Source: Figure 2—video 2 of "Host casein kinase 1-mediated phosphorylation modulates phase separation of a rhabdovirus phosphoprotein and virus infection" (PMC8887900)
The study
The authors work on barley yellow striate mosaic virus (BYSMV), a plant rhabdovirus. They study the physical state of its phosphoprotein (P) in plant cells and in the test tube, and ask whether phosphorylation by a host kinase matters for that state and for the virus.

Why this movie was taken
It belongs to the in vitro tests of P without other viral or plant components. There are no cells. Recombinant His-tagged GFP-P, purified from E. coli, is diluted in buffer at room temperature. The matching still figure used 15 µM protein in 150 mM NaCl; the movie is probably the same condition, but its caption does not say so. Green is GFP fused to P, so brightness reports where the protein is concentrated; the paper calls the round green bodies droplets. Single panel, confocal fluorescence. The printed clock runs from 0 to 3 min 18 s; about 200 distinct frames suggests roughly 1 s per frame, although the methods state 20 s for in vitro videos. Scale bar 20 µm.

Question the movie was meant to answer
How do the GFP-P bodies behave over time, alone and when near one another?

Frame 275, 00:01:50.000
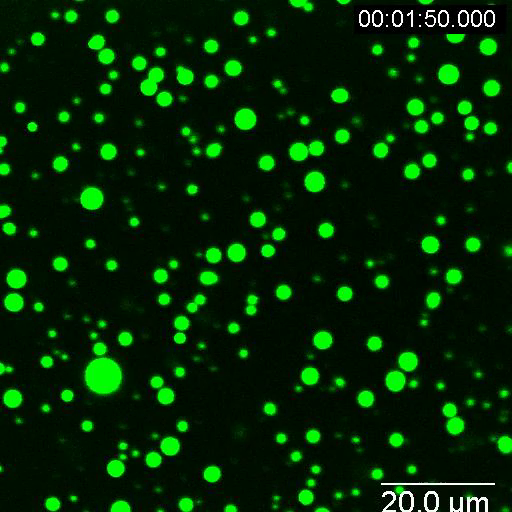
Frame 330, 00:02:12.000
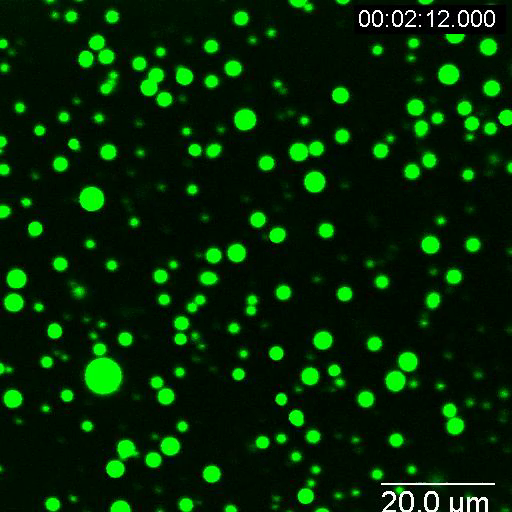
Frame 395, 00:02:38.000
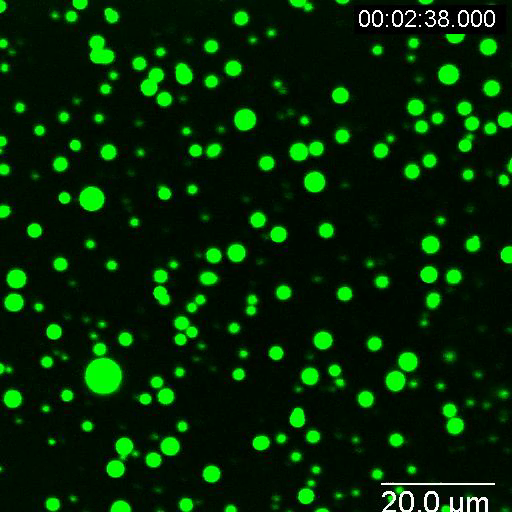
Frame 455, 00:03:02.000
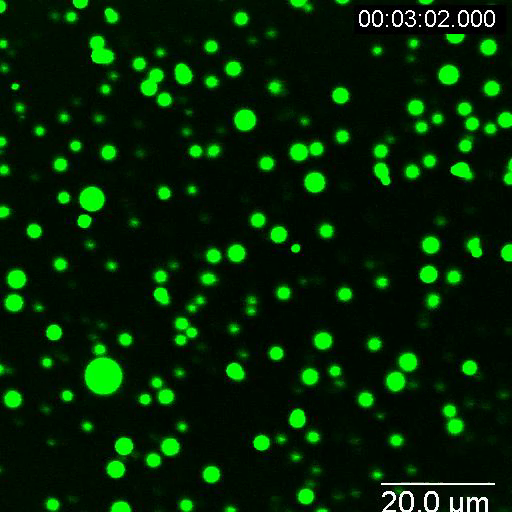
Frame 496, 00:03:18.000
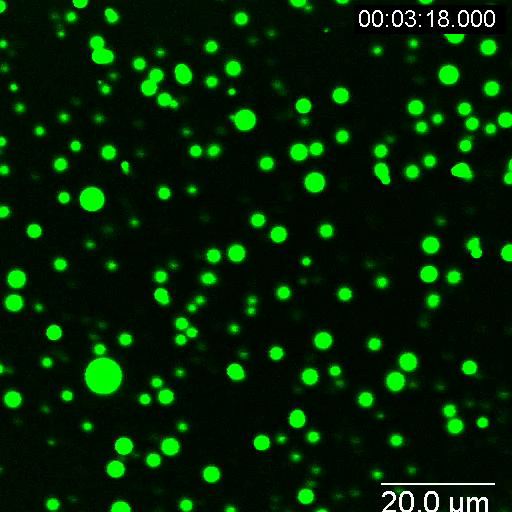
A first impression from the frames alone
Rounding after fusion slows sharply within about three minutes in GFP-P alone. Seen: most joins followed before about 125 s became nearly round in 2–12 s, while none of the ten followed after about 130 s did so within 20 s. The body below centre took about 50 s and the upper-left product stayed oval for about 40 s. Known: relaxation time scales with viscosity times size divided by surface tension, and sizes are similar, so viscosity, tension or an outside constraint must differ. Inference: P may be ageing within minutes, which is far faster than the hours reported for rabies P in the notes. Growing adhesion to the glass or landing on pinned partners could give the same delay. The background does not predict a change with time.

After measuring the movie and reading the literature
Viral protein droplets round up ever more slowly
In one recording, droplets made only of a plant-virus protein fused and became round within 20 seconds in 11 of 12 early joins but in 0 of 8 joins made after 130 seconds, as if the droplets were thickening or setting; the cause was not tested.

The cause of this effect was not tested: no control varies sample age, light dose or surface, and only one movie shows repeated fusions in vitro. What follows is the behaviour in that movie.

Droplets of a plant rhabdovirus phosphoprotein, tagged with GFP, meet and merge. In clean joins made before 80 s, 11 of 12 were nearly round 20 s later; at 80-130 s, 3 of 5; after 130 s, 0 of 8. Keeping every detected join, including touching neighbours I would exclude by eye, gives 12 of 16, 4 of 7 and 1 of 11. Relaxation time divided by diameter rose about seven-fold (95% 3-27) while product size and partner ratio stayed constant. The first reader was right about the late joins, but the change is gradual and starts by about 95 s. There are exceptions: one slow join at 22 s, one fast at 122 s, and touching pairs that do not fuse throughout.

The simplest reading is that the droplets become less fluid. If long contact with glass or long exposure of the settled partner were responsible, joins onto long-resident partners should be slowest. They were not: the delay follows clock time, not residence (partial rank correlations 0.69 and -0.01), and 4 of 4 joins at 124-146 s onto partners settled only 2-16 s earlier were slow. Settled droplets are also equally immobile throughout. Against this reading, moving bodies are not clearly less round late, and several late products failed to recentre on their partner, which adhesion would also predict. Light reaching droplets above the plane, drying, or a changing glass coating remain possible. Focus does drift, but that does not plausibly hold large doublets oval.

The paper uses the movie only to show fusion. Its Figure 2F shows the join at 54 s, inside the fast period. Figure 2, its supplement, and Figure 4-figure supplement 3 contain no time course of fusion. The paper's FRAP recovers only about 45% in vitro, and its one FRAP droplet keeps a non-round outline for minutes; both are compatible with partial setting but do not date it.

The nearest known result is gelation of rabies P droplets over hours; simulations predict non-round arrested products when hardening outruns fusion. What is left as new is a graded slowing within minutes for this protein. The age of the sample at time zero is unknown, so the speed is provisional. The decisive test is fusion time against sample age with delayed first illumination, on passivated glass or in a trap.

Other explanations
1. Growing adhesion to glass (0.12). For: nearly all joins have a stationary partner; 4 products (joins at 98, 146, 154, 174 s) ended 1.7-8 px off the partner I tracked, against 0.2-1.3 px in all 8 early joins measured; unrelaxed shape alone would also do this, and in two of them that partner was half or less of the product. Against: settled droplets jitter equally in all four epochs (0.09-0.10 px), and residence time of the partner does not predict the delay. Contact area is unseen, and a change in the glass coating with clock time is not excluded.
2. Light-driven hardening (0.2). For: the field is scanned every 2 s. Against: the in-plane dwell of the settled partner does not matter and distance from the field edge shows no relation (rho -0.17, n=13). Both tests are weak because the light cone reaches droplets above the plane. Not excluded.
3. Drying, salt or temperature change (0.08). Untested.
4. Focus drift: real; small fixed spots dim from 146 to 26 grey levels. It blurs small bodies but does not plausibly hold large doublets oval. Only 1 undisturbed droplet was available to check edge sharpness.
5. Size, threshold or repeated frames: not the cause.
6. Proximity counted as fusion: real for several pairs both early and late; the trend survives with all 34 joins kept.

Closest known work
Nearest: PMC9767369 (opened, passages): rabies virus P droplets alone, with PEG, fuse and relax; FRAP is nearly complete under 1 h, with a liquid-gel transition on ageing reported for droplets older than 3 h. Same: a rhabdovirus P alone ages in vitro. Left as new: a graded rise in fusion time within about 3 min of recording, for BYSMV GFP-P without crowder; sample age at time zero is unknown, so the speed difference is provisional.
PMC8924231 (opened, passages): simulations give aspherical arrested condensates when strong contacts build faster than droplets fuse. Same outcome, theory only.
PMC9156751 (opened, passages): Dhh1 droplets range from fluid to arrested and age. Same kind, other protein.
PMC9239117 (opened, passages): HMPV P droplets fuse; N0-P forms clumps that stick without fusing. No time trend for P alone seen.
PMC12817906 (opened, passages): SVCV P in a liquid-solid transition of mixed condensates. Other components.
PMC8514506 (abstract only): fusion of viscoelastic condensates.

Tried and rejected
Half-maximum threshold alone counts close neighbours as joined; repeated at a higher threshold with visual strips and with a fixed solidity cut. Roundness of moving bodies against time: no clear trend, only 6 late bodies. A late body skirting the largest droplet looked like failed fusion, but a dark gap is visible, so it is not used. Jagged small moving bodies may be distorted by scanning and were not used. Relation to field edge: none, n=13. Relation to partner residence: none. Residence was read from unbroken brightness at the partner's site, so earlier merging there can lengthen it.

